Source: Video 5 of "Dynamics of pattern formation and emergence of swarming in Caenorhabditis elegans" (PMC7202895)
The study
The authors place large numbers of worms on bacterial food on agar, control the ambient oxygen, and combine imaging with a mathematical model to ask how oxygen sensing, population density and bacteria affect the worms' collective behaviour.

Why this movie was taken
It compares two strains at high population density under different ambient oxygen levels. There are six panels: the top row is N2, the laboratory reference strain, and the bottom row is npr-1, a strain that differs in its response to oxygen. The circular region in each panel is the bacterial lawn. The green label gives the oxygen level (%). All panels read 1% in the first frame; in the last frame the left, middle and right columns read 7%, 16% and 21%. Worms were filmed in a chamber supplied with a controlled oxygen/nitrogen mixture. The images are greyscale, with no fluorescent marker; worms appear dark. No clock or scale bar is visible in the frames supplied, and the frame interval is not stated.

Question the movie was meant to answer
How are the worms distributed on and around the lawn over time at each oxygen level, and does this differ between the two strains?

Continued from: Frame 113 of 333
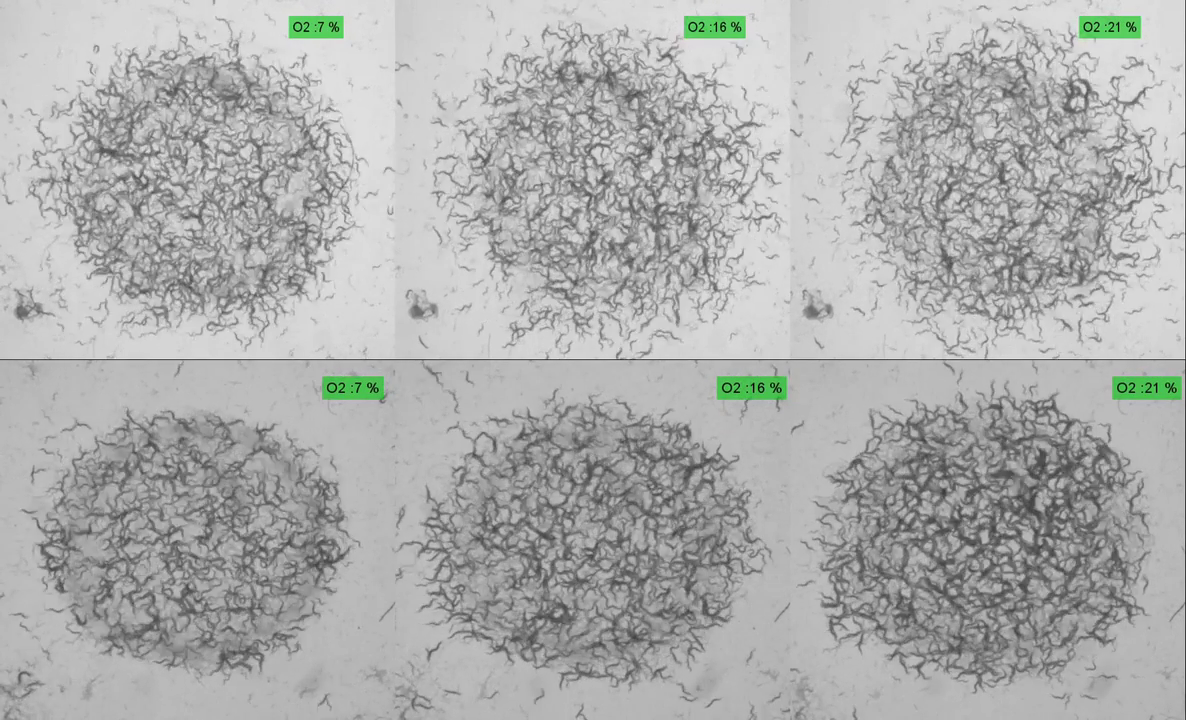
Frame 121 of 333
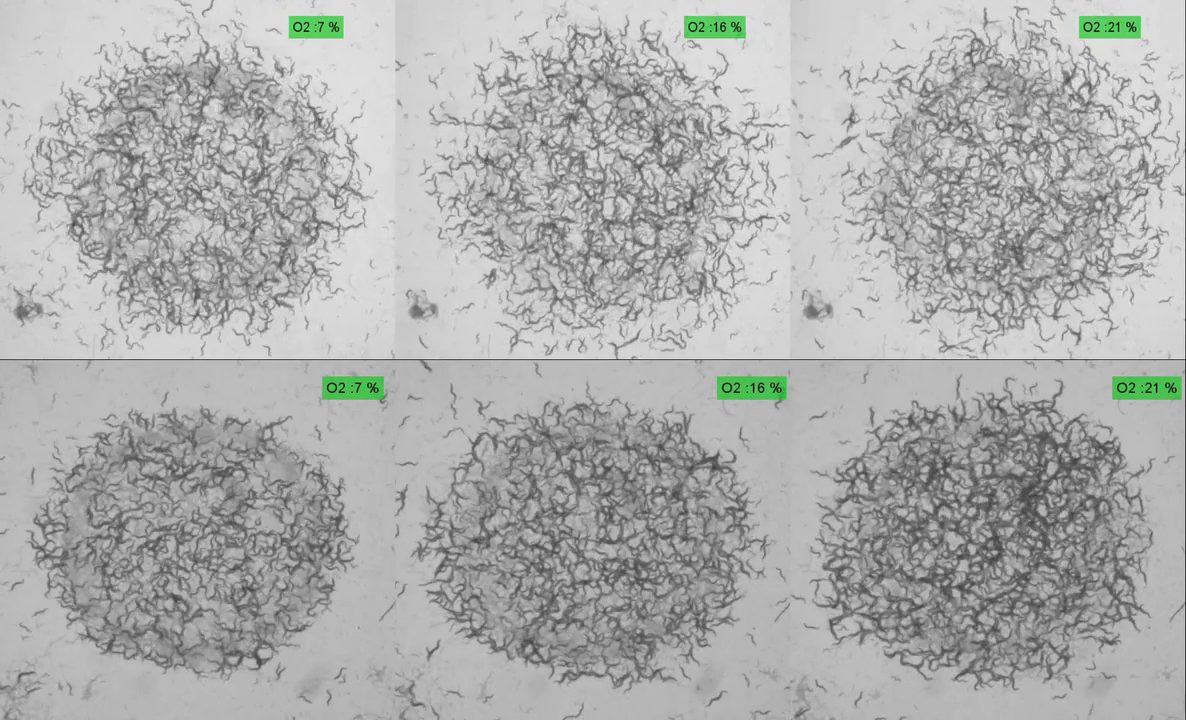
The worms at 16% and 21% are losing speed quickly, in both strains, and are down to roughly two-thirds of their 1% movement by the end of this interval. At 7%, npr-1 only begin to slow and N2 barely change. A slowing that starts sooner at higher oxygen suggests a threshold that the lawn reaches earlier when more oxygen is supplied. It resembles release from hypoxia escape, which other work finds in both strains (PMC9249223), more than arousal by high oxygen.

Slowing has not yet produced aggregates. At 21%, the compact N2 ring persists for over half of the interval, then opens, leaving its members spread among their neighbours, so it is no founding aggregate. N2 continue to spill onto the agar, where a few gather beside the lawn at 21%, and npr-1 also extend past the food edge.

In npr-1 at 21%, a dark strand thickens off-centre, although a fixed shadow there exaggerates it, and the rest of the food remains occupied. At 16%, the low npr-1 knot disperses. Lasting contacts may become likelier now that worms move less, but no coarsening is established yet.

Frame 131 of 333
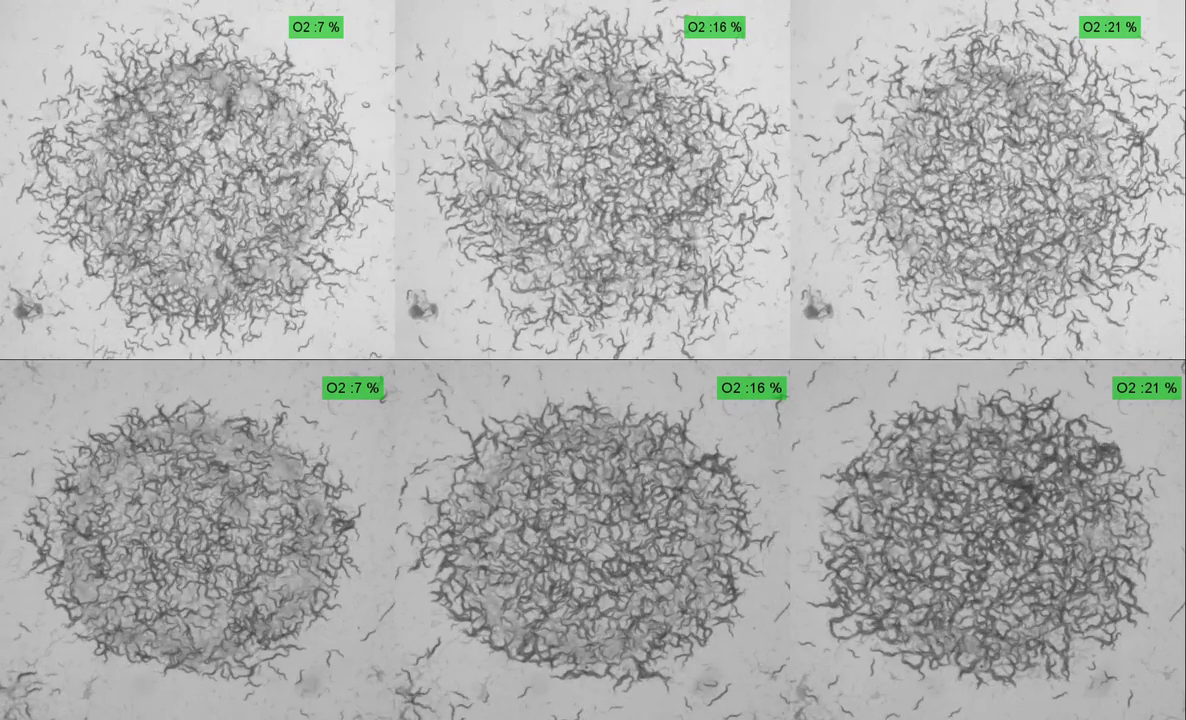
The slowdown now reaches every population, though unequally: at 21% both strains, and npr-1 at 16%, move less than half as much as at 1%; N2 at 16% move about half as much; and at 7% npr-1 have slowed by roughly a third and N2 only slightly. Worms outside the npr-1 lawns at 16% and 21% keep crawling, so this is a response on the food, not a general loss of movement.

As they slow, the npr-1 worms at 21% settle side by side into a fine net of cords around small clearings across most of the lawn, with a compact dark knot off-centre that partly overlies the fixed shadow. The npr-1 worms at 16% form a thinner net and hold a clump at the upper lawn margin. The nets are clearer because contacts last longer, since the gaps have not yet widened much. N2 at 21% remain mostly separate, and their group on bare agar breaks up.

Probably oxygen on the lawn is now adequate for feeding worms to dwell. At 7%, N2 open a clearing low in the lawn that refills, and a small knot forms near the upper margin late on, which resembles ordinary turnover.

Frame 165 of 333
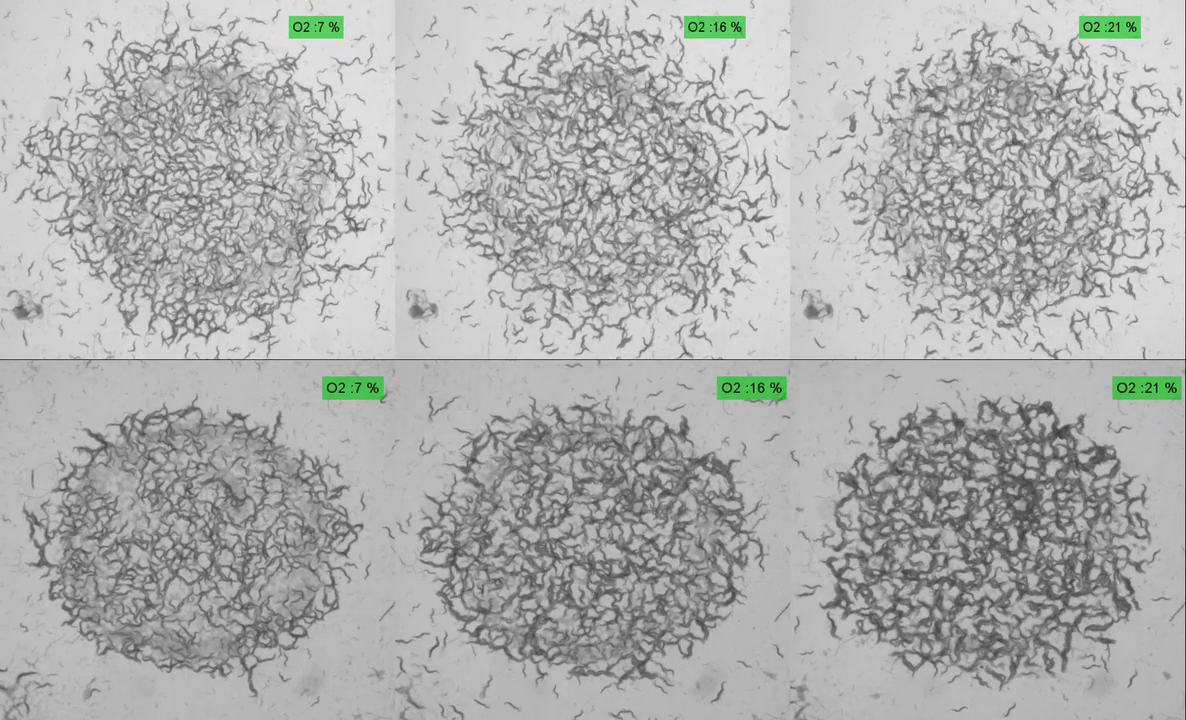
All six populations have settled, to roughly 20–30% of their 1% movement, and only now does coarsening begin at the higher oxygen levels. The npr-1 worms at 21% hold their neighbours instead of just meeting them: their cords thicken and shorten, and the clearings between them widen across the whole lawn. At 16% npr-1 follow the same course with thinner cords. At 7% most stay finely meshed, with thicker strands at the upper lawn margin.

N2 at 21% begin to form a somewhat coarser net of short, joined strands, and N2 at 16% much less. At 7% N2 were the last to slow and remain finely spread, although small rings of worms near the lower margin last through the second half. N2 now occupy a broad fringe outside the food at every oxygen level, more than npr-1 do.

Slowing alone does not make aggregates, since both strains also settled at 7%. Probably, above an intermediate oxygen level, worms slow further or stay longer where neighbours' respiration lowers oxygen, so density reinforces itself everywhere at once, giving a net and not one founding clump. The denser npr-1 packing at 21% may exaggerate its lead.

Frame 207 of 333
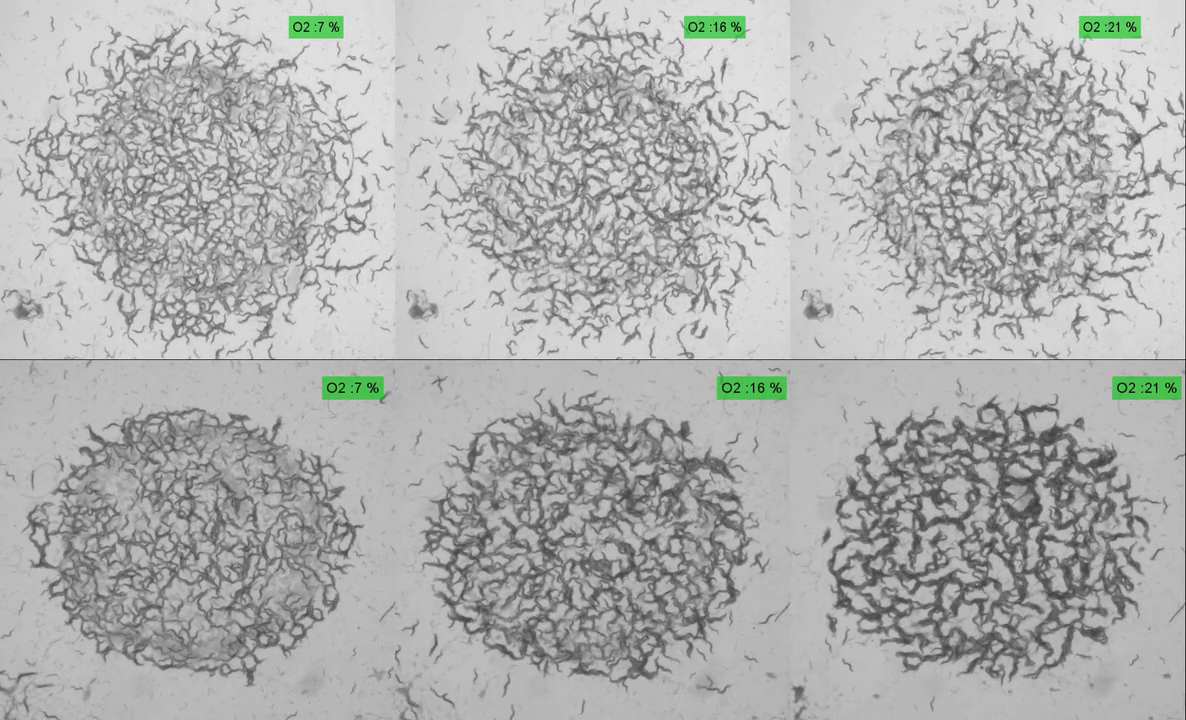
The npr-1 worms at 21% are separating into crowded strands and nearly empty food. Neighbouring clearings merge, while the strands around them thicken and keep much of their layout over the last several frames. Individuals are probably recruited from the gaps and then stay, and npr-1 also withdraw from the fringe onto the food. The off-centre dark area opens into a clearing ringed by strands, and the shading inside it is the fixed shadow, so it was not a single centre of aggregation.

Probably worms move fast in oxygen-rich gaps and slow where shared respiration depletes oxygen, so small density differences amplify throughout the lawn. The fairly regular spacing fits such an instability, though adhesion or touch-based attraction could also contribute.

N2 at 21% are coarsening too: they pack side by side into thicker, joined bundles with wider gaps, at about the same pace as npr-1 at 16%. N2 at 16% and both strains at 7% hardly change. Clustering therefore depends on oxygen in both strains, and wild-type NPR-1 weakens this response without abolishing it. N2 keep their broad fringe outside the food, unlike npr-1.

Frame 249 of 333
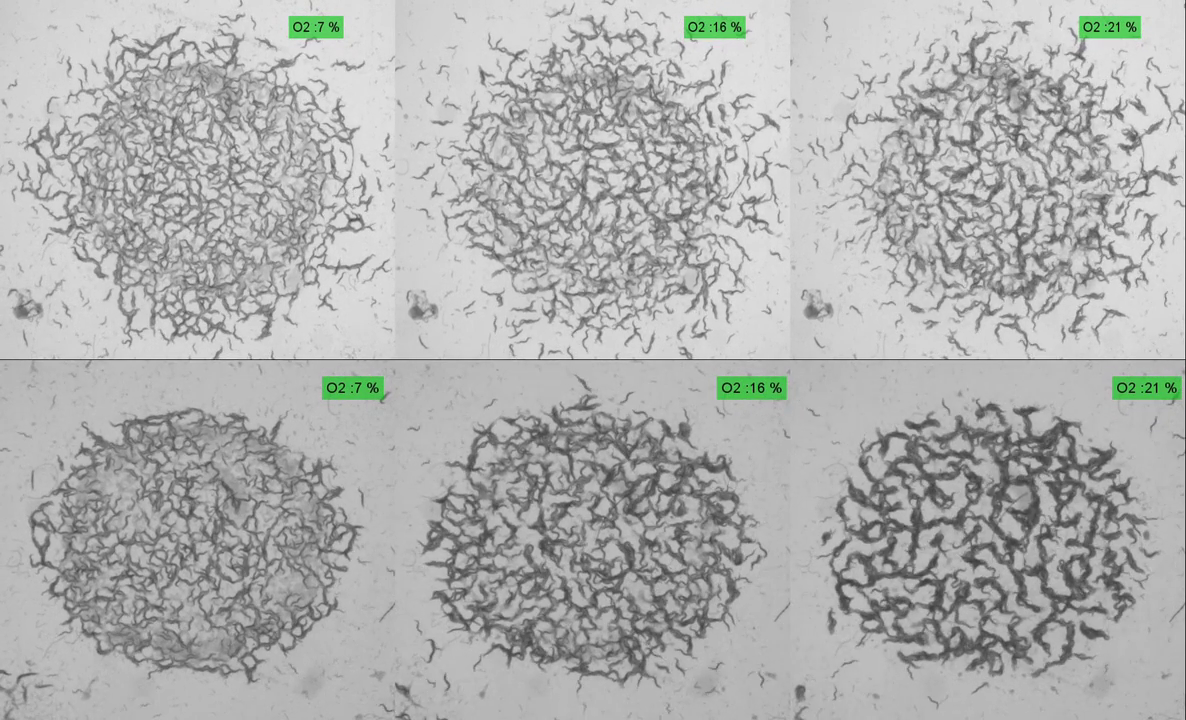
N2 worms at 21% continue to bunch, packing side by side into short, thick bundles separated by wider gaps, and N2 at 16% do so more weakly. Probably high density lets many respiring N2 lower oxygen enough for even a modest tendency to slow there to reinforce crowding. N2 also bundle around the lawn fringe, where food is presumably thin, so contact between bodies may contribute.

The npr-1 worms at 21% keep coarsening: the spacing of their pattern widens by nearly a fifth over this interval as clearings enlarge and links break, while many thick strands hold their position. This suggests that worms now redistribute mainly between established strands. At 16% npr-1 cords thicken and more food is left bare. At 7% both strains stay finely meshed and nearly still, so high oxygen remains the best-supported trigger.

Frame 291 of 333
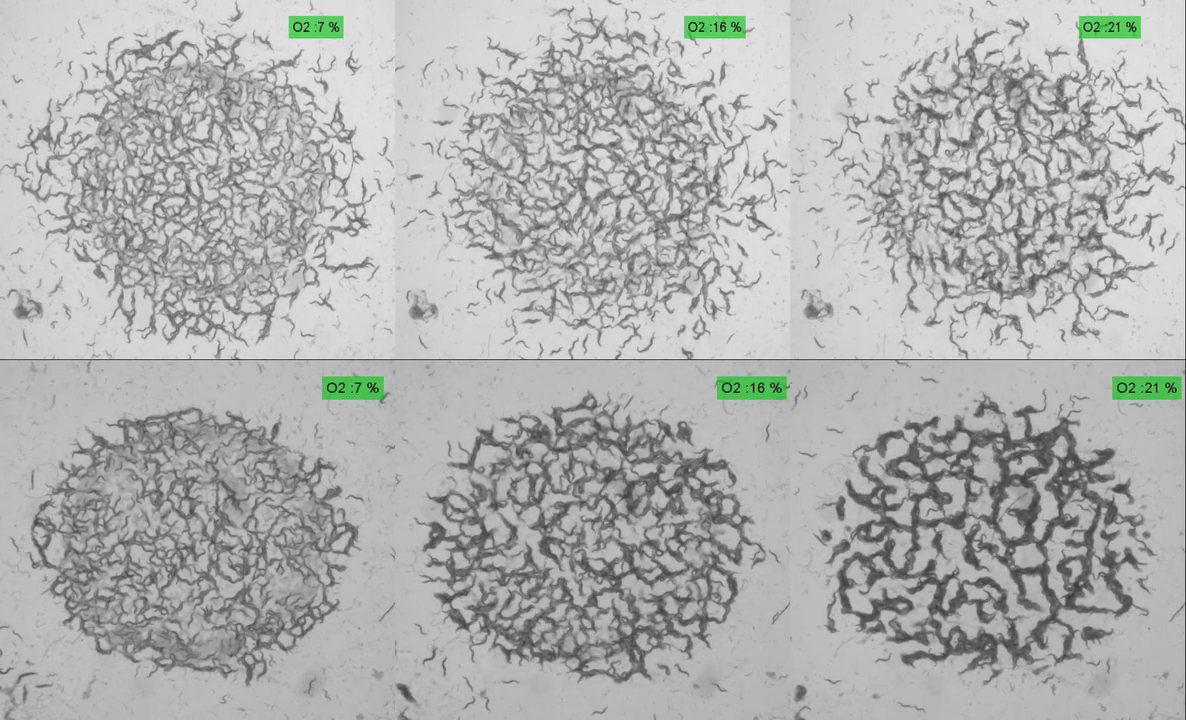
The npr-1 worms at 21% have settled into a labyrinth: thick, branching strands with clean borders enclose food that few loose worms still cross. Many strands keep their place through the interval while worms shift along their edges, and links now form as well as break, so the pattern is being maintained and remodelled more than built anew. Similar spacing throughout, with no collapse into one mass, suggests that local crowding is self-reinforcing only over a short range, probably because respiration lowers oxygen only around each strand.

N2 at 21% join their short bundles into longer, branched cords, including out over the lawn fringe. This strengthens the case that wild-type NPR-1 weakens or delays the response without preventing it, although N2 strands remain thinner and looser. At 16%, npr-1 open wider clearings between thickening cords, while N2 only link modestly. Both strains stay finely meshed at 7%, so the response still follows oxygen, with worm number an unresolved contributor.

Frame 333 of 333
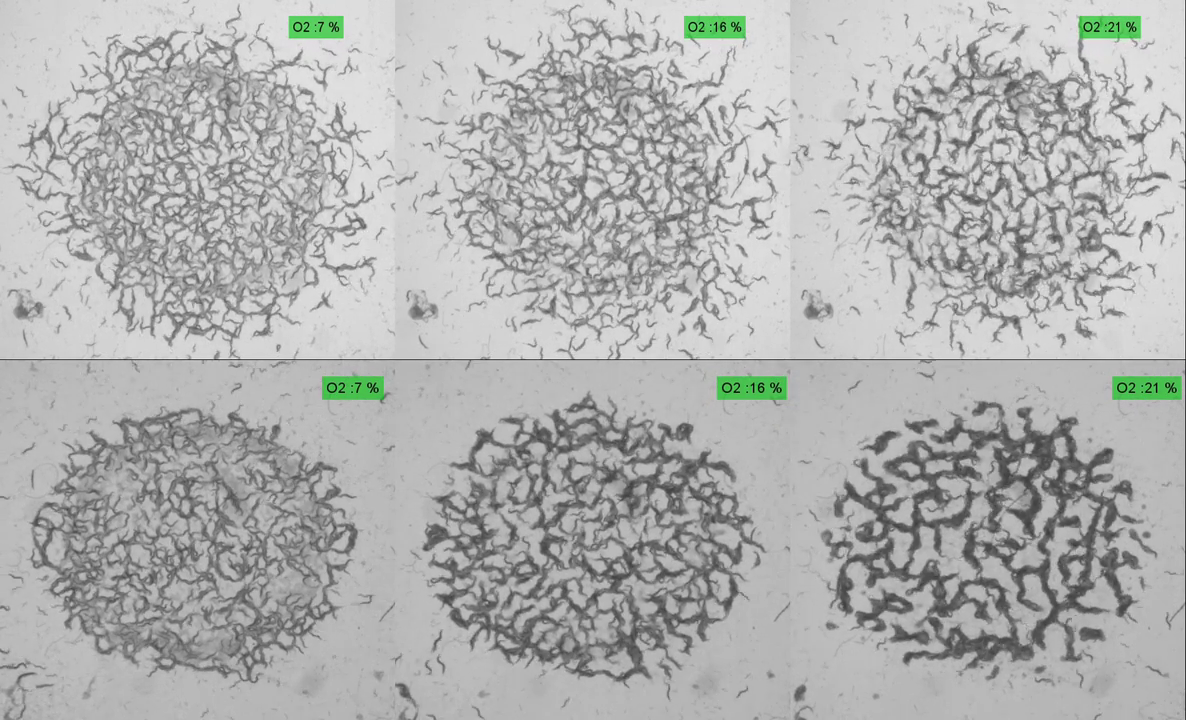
The npr-1 worms at 21% keep their labyrinth to the end, remodelling it slowly: long strands hold much of their course through the interior, while links near the lawn margin break and leave short, rounded bundles. Worms therefore probably stay within strands long enough to preserve the pattern, exchanging mainly along edges and at ends. At 16%, npr-1 cords thicken a little further, so that population may still be coarsening.

N2 at 21% also keep short, thick bundles and branched cords, but these shift and reconnect more readily, consistent with weaker retention. N2 at 16% change little, and both strains remain comparatively fine-meshed at 7%, although npr-1 hold some thicker loops at the margin.

Overall, higher oxygen promotes patterned crowding in both strains, more strongly in npr-1. Oxygen-dependent speed combined with local respiration could explain this, but the movie measures neither local oxygen nor individual speed, and cannot exclude contact attraction or unequal worm numbers.

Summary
Thousands of worms share a bacterial lawn whose oxygen is set by supply from the gas and consumption by worms and bacteria. From other work, oxygen-sensing neurons drive avoidance of high oxygen, and N2's active NPR-1 receptor dampens this response on food. At 1% oxygen (frames 1–85), both strains stayed dispersed and crawled restlessly, as in the hypoxia escape known for both strains (PMC9249223). The labels changed at frame 86, but nothing clear followed for about 20 frames except a growing fringe. Worms on food then slowed, from about frame 110 at 16% and 21% and frames 123–128 at 7%, settling to roughly a quarter of their earlier movement by frame 165. Only after slowing did the pattern coarsen: npr-1 at 21% formed a net (frames 131–165) whose clearings merged by frame 207, leaving a slowly remodelled labyrinth by frames 291–333. npr-1 at 16% and N2 at 21% coarsened more weakly from about frame 165, N2 at 16% changed modestly, and both strains stayed finest-meshed at 7%. Probably worms linger where shared respiration lowers oxygen, so crowding reinforces itself, but local oxygen was not measured here.

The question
The movie answers this clearly for the pattern and only partly for its cause. At 1%, both strains cover their lawns (frames 1, 65). After the switch there are two responses. Slowing occurs in both strains at every level, soonest at 16% and 21%. Coarsening needs higher oxygen: a fine mesh at 7%, cords at 16%, and the thickest strands with the widest clearings at 21% (frames 165, 333). The strains differ in degree: pattern spacing in the central lawn grows about 1.6-fold in npr-1 at 21% but only about 1.2-fold in N2, which also occupies more of the fringe. In the companion low-density movie, npr-1 at 21% gathers into separate clumps while N2 stays scattered, so density seems necessary for the N2 response. The three views of each strain share the same debris, so they are probably one plate taken through successive runs. Oxygen level may then be confounded with run order and food depletion; npr-1 at 21% began densest, and 16% npr-1 may still be changing.

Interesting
First, slowing lags the labelled step by about 25 frames at 16% and 21% and by about 40 at 7%, while worms outside the npr-1 lawns at 16% and 21% kept moving. A lag that grows as the supplied oxygen falls fits a lawn whose respiration must be outpaced before hypoxia ends, with moderate confidence. Microsensor readings with single-worm tracking would test it.

Second, npr-1 at 21% forms a branching network of similar spacing and does not collapse into one mass. This suggests short-range reinforcement, with moderate confidence, but the role of oxygen is uncertain. In a companion movie with a probe, oxygen stayed near 18% while strands were thin and fell to 0.2% only under a thick swarm, and calculations elsewhere argue that small aggregates cannot deplete oxygen steeply (PMC6522220). Worms might respond to shallow gradients, or touch could contribute. Matched densities and killed bacteria should alter the spacing if oxygen sets it.

Third, both strains spread beyond the food as the slowdown approaches (frames 98 to 131), even at 7%. N2 then stay outside at every level, whereas npr-1 draw back onto the lawn at 16% and 21%. Rising oxygen may first make the fringe tolerable, and the npr-1 response to high oxygen may then pull worms back to oxygen-poor food. The spread is clear, the explanation speculative. Labelled bacteria, edge-crossing counts and constant-1% controls would test it.

